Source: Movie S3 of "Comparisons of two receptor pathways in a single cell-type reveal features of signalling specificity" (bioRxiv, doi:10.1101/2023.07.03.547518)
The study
The authors built an Arabidopsis thaliana line, "2-in-Endo", in which two receptors can be triggered separately in the same root cell type, the endodermis. SGN3 is the native receptor for the developmental peptide CIF2; FLS2, the immune receptor for the bacterial peptide flg22, is expressed from the SGN3 promoter in an fls2 mutant. The CIF1 and CIF2 genes are knocked out, so SGN3 signals only when peptide is added.

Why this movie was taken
It is one of a set following transcriptional reporters chosen from RNA-seq data. Living roots of 2-in-Endo seedlings carry pWRKY30::NLS-3xmVenus, a nuclear fluorescent protein driven by the WRKY30 promoter. Left panel: 1 µM CIF2; right panel: 1 µM flg22. Colour shows fluorescence intensity (bar at bottom right, dark/blue low to yellow/white high). Confocal imaging, one frame per hour for 8 h; printed clock in h:min. Scale bars 25 µm. The position along the root is not stated for this movie.

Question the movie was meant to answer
Does WRKY30 reporter signal change over time after each peptide, and how do the two treatments compare?

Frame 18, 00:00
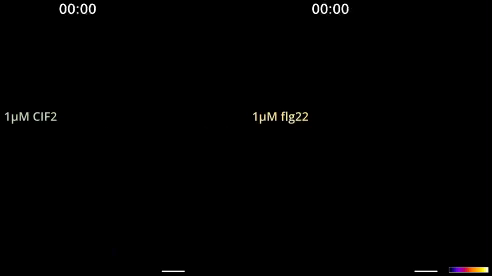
The endodermis, the cell layer that rings the root's vascular core, is close to rest here, with the WRKY30 promoter silent or nearly so: no nuclear Venus shows in the flg22 root, and one nucleus near the field edge of the CIF2 root is only just above the display floor. Normally, CIF peptides from the stele reach SGN3 on endodermal cells. From other work, this signalling drives the Casparian strip domains to fuse into a continuous barrier, and prolonged stimulation triggers extra lignin and suberin (PMC11183077). With CIF1 and CIF2 deleted, SGN3 has lacked these ligands until now.

FLS2 normally detects bacterial flagellin through flg22 and starts immune signalling. Both receptors are leucine-rich repeat kinases, and both pathways stimulate MAP kinases (PMC7196915, PMC4197828), so placing FLS2 under the SGN3 promoter asks whether the same cells read the two inputs differently. WRKY30 encodes a transcription factor and was the most strongly flg22-induced gene in Arabidopsis seedlings after 30 min (PMC4191550), making its promoter a useful test.

The reporter has to be transcribed, translated, matured and imported into nuclei, so its signal will lag promoter activation, probably by about an hour. Because Venus is stable, brightness will reflect accumulated output more than momentary transcription. The dark start means later nuclear signal can be read largely as induction, although the one faint nucleus hints at weak basal expression that this display range mostly hides.

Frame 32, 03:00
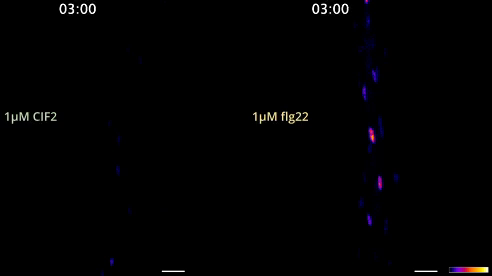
Cells in the flg22-treated root have switched on the WRKY30 promoter: Venus was just detectable in about two nuclei at 01:00, clearer in several by 02:00, and now fills a string of spindle-shaped nuclei stretched along the root axis. Total reporter signal rises nearly fourfold between 02:00 and 03:00. FLS2 expressed from the SGN3 promoter is therefore probably coupling to the cells' own signalling machinery, most likely through MAP kinases acting on transcription factors already present. Most nuclei lie in narrow lengthwise files, as expected for endodermis, though no marker here confirms cell identity.

The response is uneven: two nuclei are far brighter than their neighbours. Those cells may have responded earlier or more strongly, through differences in receptor level, peptide access or maturity, although nuclei out of the focal plane would also look dimmer.

The CIF2-treated root is not slower to start. At 01:00 one of its nuclei outshone any in the flg22 root, but that nucleus has gained little since, and only about seven faint ones are now detectable. SGN3 probably activates this promoter too, but weakly. One root per treatment cannot exclude basal expression or a difference in position along the root.

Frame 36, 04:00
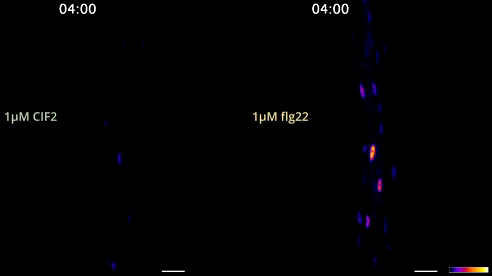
The flg22-treated cells are still adding reporter, with total signal up by about half in an hour, so WRKY30 promoter output, or translation of transcripts already made, continues to outpace Venus loss. The brightest nucleus has climbed further up the intensity scale, several weaker ones have strengthened proportionally more, and more faint nuclei now stand out beside them. The second-brightest has gained only slightly, so cells differ in pace as well as level, though small focus shifts could contribute.

Some nuclei also seem to travel within their cells: the brightest lies roughly 20 µm further along the root axis and is tilted differently, while the next one along has hardly moved. Whole-root drift would carry both together. In other plant cells, nuclei move along actin with myosin motors, which probably applies here, but hourly sampling leaves individual identities uncertain.

The CIF2-treated root has gained reporter too, at a far lower level: its total is up by nearly half, mainly because one nucleus midway along is now almost three times as bright as any there an hour ago, though focus could contribute. SGN3 is therefore probably driving a small, real output. A strong response that is merely delayed is not excluded.

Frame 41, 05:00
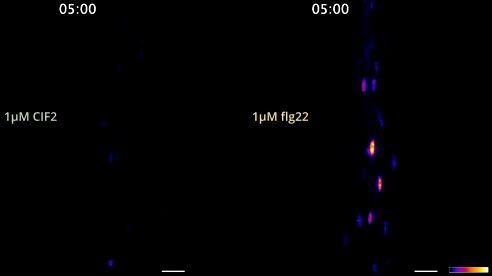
The flg22-treated cells are still gaining Venus at five hours, so reporter production and maturation together continue to outpace loss, although total signal now grows by about a fifth per hour rather than half. The brightest nucleus has moved nearer the top of the intensity scale, and the next brightest, which gained little in the previous hour, has clearly strengthened. The mid-level nuclei have risen by a similar fraction, roughly a quarter to a third, so strong and moderate responders are climbing together rather than the gain being confined to a few cells. In other flg22 studies, activated FLS2 is internalised (PMC3873229), and early defence transcripts can rise within 30 min (PMC4191550). Long-lived transcripts could therefore sustain part of this rise, though continued promoter activity is equally possible.

Nuclei have again shifted by different amounts, from a few micrometres to about 10 µm, consistent with movement within cells.

The CIF2-treated root has stopped gaining overall: the nucleus that had brightened midway along is weaker, one at the field edge is somewhat brighter, and the total is unchanged. This weakens the simple-delay explanation and favours weaker coupling of SGN3 to this promoter, at least in this root.

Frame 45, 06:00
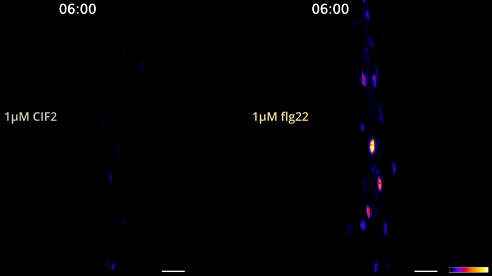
The flg22-treated cells are still accumulating Venus at six hours, with total signal up by a little over a tenth. The mid-level nucleus below the two strongest has strengthened again, by about a quarter, and its dimmer neighbour also gains, while the second-brightest is almost unchanged, so cells are not climbing in step. Differences in receptor level or signalling history probably contribute. The brightest nucleus now reaches the top of the display range, which could hide any further rise.

The strengthening nucleus and its dimmer neighbour have shifted in opposite directions along the root axis, each by roughly 5–8 µm. Whole-root drift or uniform growth cannot do that, which strengthens the case for movement within individual cells. A weak nucleus that now stands apart near the brightest one is probably the one that lay against it an hour ago, about 25 µm away, rather than a late responder.

The CIF2-treated root shows a few more barely detectable nuclei, but none builds up and its total signal is flat. Some of its nuclei have moved too, one by roughly 20 µm while others stayed put, so this movement is not special to flg22. SGN3 output at this promoter remains weak here, even after six hours.

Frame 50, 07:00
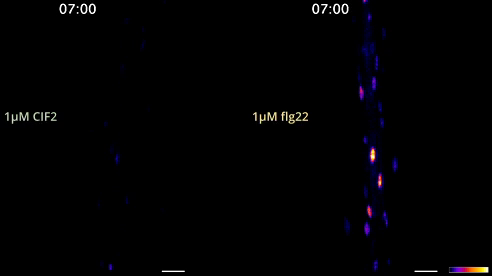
The flg22-treated cells are still adding Venus at seven hours, but slowly: total signal is up by under a tenth, with no sign of a general decline. The second-brightest nucleus, nearly flat in the last interval, has climbed again, and the third has strengthened more modestly, as has its dimmer neighbour. The brightest stays at the top of the display range, so its true trend is hidden. One nucleus farther along the file looks a little brighter at its peak, while most weaker cells have changed little. Continuing accumulation fits ongoing promoter activity or long-lived reporter mRNA, and this stable protein cannot separate them. The slowing could mean that promoter output is falling or that loss is catching up. The pauses and gains in single nuclei may partly reflect focus.

The two brightest nuclei have moved toward each other, by roughly 9 and 4 µm, and the nucleus farther along shifted about 14 µm while its neighbour moved much less. This again fits independent movement within cells.

The CIF2-treated root still has only scattered faint nuclei. The brighter ones can be followed from an hour ago with little net gain, and the dimmest come and go near the detection limit, probably through movement or focus. SGN3 signalling is holding a low level rather than building up.

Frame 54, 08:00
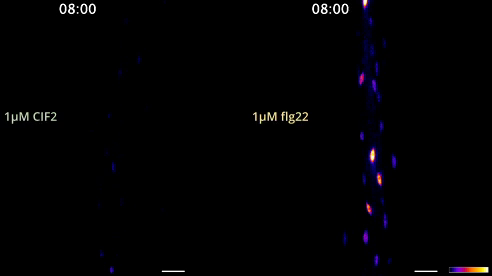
The flg22-treated cells hold or still add to their Venus at eight hours, though the gains are now modest. The third-ranked nucleus has strengthened again, approaching the second, which is nearly unchanged; the brightest remains at the top of the display range. Production is therefore at least matching loss, with no decline in sight.

A very bright nucleus now shows at the field edge, where only a dim sliver was visible an hour ago. It has probably moved into view rather than switched on abruptly, so strong responders are not confined to the central group. Nuclear movement continues: a mid-level nucleus has shifted about 10 µm one way along the root axis, another farther along about 15 µm the opposite way.

The CIF2-treated cells still show only scattered faint nuclei. Over eight hours, FLS2 drove much stronger WRKY30 reporter output than SGN3 in these two roots, though unequal receptor levels or root position could contribute.

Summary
Endodermal cells can read two peptides in this line: SGN3 senses CIF2, a developmental signal, and FLS2 senses flg22, a bacterial one. Both pathways are known to stimulate MAP kinases (PMC7196915, PMC4197828), which probably act through existing transcription factors to reach the WRKY30 promoter. Each responding cell then makes Venus, which is imported into its nucleus and, being stable, records accumulated output.

At 00:00 the flg22 root was dark and the CIF2 root held one barely detectable nucleus. By 01:00 faint nuclei showed in both. The flg22-treated cells then pulled far ahead, gaining fastest between 02:00 and 03:00, when a string of elongated nuclei had filled with Venus, two far brighter than the rest. From 04:00 to 08:00 strong and moderate responders kept gaining at a slowing overall rate. The brightest reached the top of the display range by about 06:00, the third-ranked nucleus rose every hour, and no general decline followed. The CIF2-treated cells gained a little until about 04:00 and then held level. Nuclei shifted independently along their cells in both roots.

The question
WRKY30 reporter signal changes strongly after flg22: it is absent at 00:00, just visible at 01:00, clear by 02:00–03:00 and still rising slowly at 08:00. After CIF2, faint nuclei are detectable from 01:00, rise slightly to 04:00 and then plateau. The CIF2 signal appears no later than the flg22 signal, so the difference is in strength and persistence of accumulation rather than a delayed start. By 08:00 the flg22 root shows roughly thirty times more signal within the display range.

The movie answers clearly for these two roots but only partly in general. It shows one root per treatment, without a mock control or a stated position. It cannot show whether the difference comes from receptor identity, receptor level or cell maturity. The fold difference is only rough, because faint CIF2 signal is lost at the display floor and a few flg22 nuclei reach its ceiling. In a companion movie of the PRK1 reporter, the CIF2-treated root kept brightening for 8 h, so CIF2 at this dose can be accompanied by sustained reporter gain under similar imaging, though in another root and reporter.

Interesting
1. Flg22-treated cells differ widely in reporter level: one nucleus was near the display maximum at 05:00, another climbed steadily to about half of it by 08:00, and others stayed dim. Yet many rose by similar fractions per hour, so they may share a time course and differ mainly in gain. Receptor abundance or a signalling threshold could set this. The unevenness is clear, its cause unknown, and focus contributes. Imaging tagged FLS2 and a nuclear reference marker together in full z-stacks would test it.

2. Nuclei moved roughly 5–25 µm between hourly frames, neighbours sometimes in opposite directions, probably by actin–myosin transport. I am fairly confident of the movement, and because it also occurs in the CIF2 root, flg22 need not drive it. Frequent imaging of a constitutive nuclear marker, with mock treatment and actin or myosin inhibition, would tell.

3. CIF2-treated cells go from almost no signal to a low plateau by about 04:00. This could be weak SGN3 coupling, a brief response held visible by stable Venus, basal expression, or a reaction to mounting and imaging. I cannot choose between these. Mock-treated and sgn3 mutant roots, plus a destabilised reporter, would separate them.

